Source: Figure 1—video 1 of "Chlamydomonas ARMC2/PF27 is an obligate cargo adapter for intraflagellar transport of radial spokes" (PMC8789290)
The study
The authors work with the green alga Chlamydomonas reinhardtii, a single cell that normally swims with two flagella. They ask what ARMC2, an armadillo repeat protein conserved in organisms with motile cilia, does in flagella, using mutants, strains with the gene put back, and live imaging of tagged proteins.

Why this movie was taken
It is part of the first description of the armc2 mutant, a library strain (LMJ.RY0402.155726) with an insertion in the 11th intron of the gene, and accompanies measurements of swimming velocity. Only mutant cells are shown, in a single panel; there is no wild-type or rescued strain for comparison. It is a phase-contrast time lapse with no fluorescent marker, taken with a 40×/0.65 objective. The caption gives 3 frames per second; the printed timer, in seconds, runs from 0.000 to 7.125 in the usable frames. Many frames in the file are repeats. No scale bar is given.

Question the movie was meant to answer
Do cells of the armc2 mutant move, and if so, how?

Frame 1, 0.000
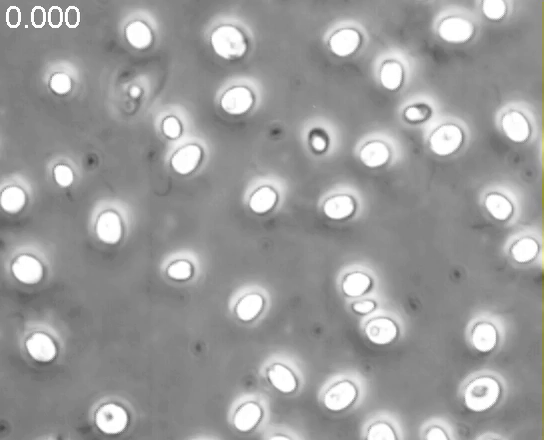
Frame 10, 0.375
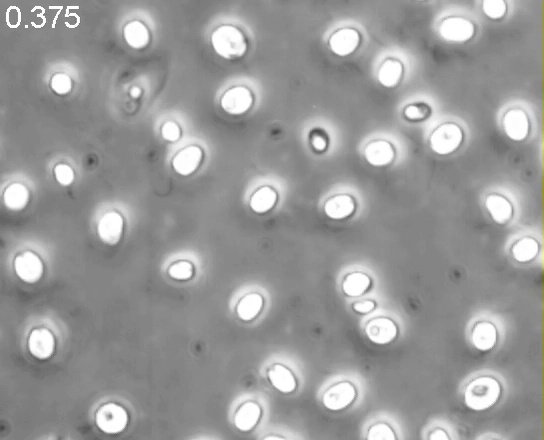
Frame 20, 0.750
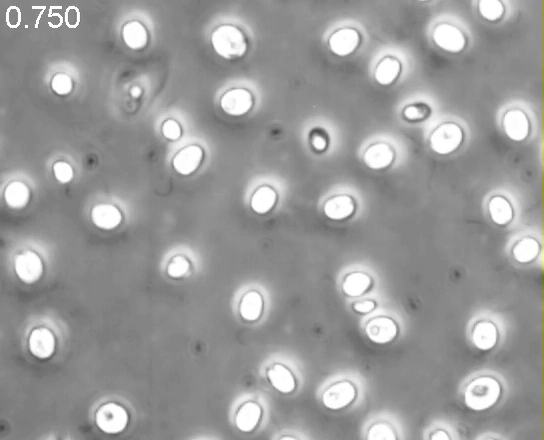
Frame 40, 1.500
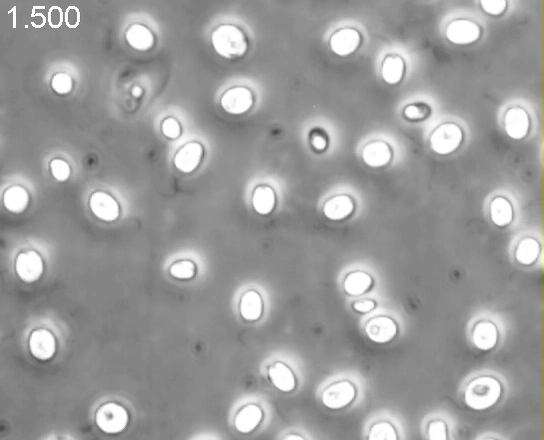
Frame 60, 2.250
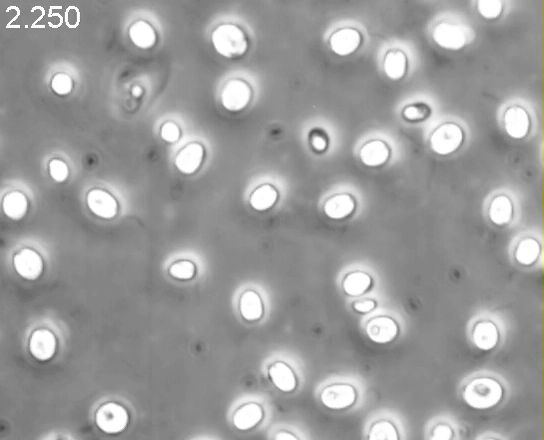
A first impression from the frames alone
Mutant cells switch repeatedly between the same two body angles instead of turning at random. Seen: the small cell lies near-horizontal at 0.000-0.375, tilts about 40° at 0.750-1.125, returns to near-horizontal at 1.500-2.250, tilts again by 3.375, is tilted at 4.500-4.875, near-horizontal at 5.625-6.750 and tilting again at 7.125. The left-of-center cell likewise alternates between near-upright (0.000-0.375, 3.000-3.750) and near-horizontal to oblique (0.750-2.250, 4.500-6.750), then starts to move again. The notes describe single turns but not this two-state pattern. Inference: random or gradually accumulating torque would make the angle wander. Bounded switching suggests two mechanical states, for example one flagellum stuck to the glass and acting as a spring, or an axoneme that snaps between two bent shapes when beat control is impaired.

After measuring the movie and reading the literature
A few paralysed algal cells revisit earlier angles
In a film with only 20 real pictures over 7 seconds, 3 of 23 turning cells of a non-swimming alga moved back and forth between two groups of body angles, but for most cells, including one of the two named by the first reader, the turning cannot be told from random jerks.

The broad claim, that these mutant cells switch between the same two angles instead of turning at random, is not supported. When each cell's own turns are given random signs, only 4 of 23 turning cells stay more confined than chance, and only 2 of 23 when the turns are shuffled; no cell changes back and forth more often than correlated noise would. The movie has just 20 different images in 7.1 s, so this is also a weak test, and the failure does not prove randomness.

What survives is narrower. Three of 23 cells fall into two angle groups and change between them at least three times, against 0.72 expected, p=0.03, with a criterion set after looking. The best case is the small cell the reader named. Its axis lies at about 2-20 degrees or about 31-48 degrees, with five changes, whatever the segmentation threshold. Its angles cluster more than correlated noise. Against a simple rocking motion sampled this sparsely the evidence is marginal: p=0.058 with all images, 0.037 without blurred ones. One of its turns is a gradual climb and one return is partial. The other two returning cells do not beat the rocking test (p=0.052 and 0.47).

The second cell the reader named does not fit. Its visible flagellum shows it facing up, lower-right, up again, then right, with blurred, out-of-focus flips between. It revisits 'up', but the other direction differs by 30-40 degrees.

Turns are not synchronous and drift is at most 1.5 px, so flow or stage shake is unlikely. Seen: bodies turn, and in two cells resolved flagella change position as they do. Untested: that flagella drive the turns, that the body is held, and that the mutation is responsible. Two of the three returning cells swing about a point within the body, the third does not. A snapping axoneme, a spring-like stuck flagellum, and faster rocking between images all remain open. No wild-type, rescue or flagella-free film exists; the two other movies opened show flattened rescued cells.

The source paper, opened, is also the nearest known result: it says this strain has 'residual jerky movements resembling pf27' and cites this movie. Figure 1 plots velocity only, and its supplement holds no motility data. Related papers describe gliding of paralysed cells and pressure-induced jiggling. Left as new is only that 3 of 23 cells revisit two groups of angles, a small detail of a known phenotype.

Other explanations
1. Two discrete mechanical states (snapping axoneme, or a stuck flagellum as a spring): about 10%. For: 3 of 23 clustered and returning cells; the small cell without blurred images, p=0.037 against sinusoids. Against: 18 of 23 unclustered; against sinusoids p=0.052 for 236,97 and 0.47 for 264,199; gradual climbs and intermediate angles; the left cell fails. Needed tests that cannot be run: fast filming, longer tracks, dwell times, non-stick glass.
2. Random, unconfined jerks that happen to revisit angles: not excluded for 19 of 23 cells by the random-sign test; compatible with the best explanation.
3. Faster rocking aliased by 2.7-3 images/s: about 10% as main cause. For: sampling and unknown exposure. Against: runs of nearly equal angle with sharp edges and resolved, slowly changing flagella. Not excluded for transitions.
4. Out-of-plane tilt or focus: contributes in blurred frames; the small cell keeps two groups without them.
5. Drift, flow, stage motion or repeated frames: <2%.
6. Gliding by surface transport, known in paralysed cells: not tested; two cells moved 23 and 43 px.

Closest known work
PMC8789290 (opened): nearest; same strain and same movie, reports residual jerky movements. Left as new: only that 3 of 23 turning cells revisit two groups of angles.
PMC7005269 (opened): pf14 non-motile by eye at <=20 MPa; under high pressure some cells swim or 'jiggle', with beating and non-beating states thought to be in equilibrium. Similar mutants; differs: activity states, not angles.
PMC3679542 (opened): paralysed pf18 cells glide on surface-held flagella by IFT motors; translation, not recurrent angle.
PMC6249098 (opened): dynein switching between sides of the axoneme; central-pair mutant flagella described as paralysed and rigid. Background.
PMC3038898 (opened): pf14 described as paralysed; no angle data in the passages returned.
PMC4924999 and PMC7423358 (search only): flagellar oscillation; not opened.

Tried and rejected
Bounded rather than random turning as a rule: 4 of 23 (random signs) or 2 of 23 (shuffled). Excess number of back-and-forth changes: 0 of 23. Two angles as a population rule: 18 of 23 fail. Bimodality coefficient also passes 5 of 23, but only 3 of these are the same cells as in the two-group test, and 264,199 fails it (p=0.058). Two-state reading of the left cell. Common motion or flow. Slow-climb, fast-return sawtooth: mean step skew -0.32, p=0.21. Common pivot: poor fit in most cells.

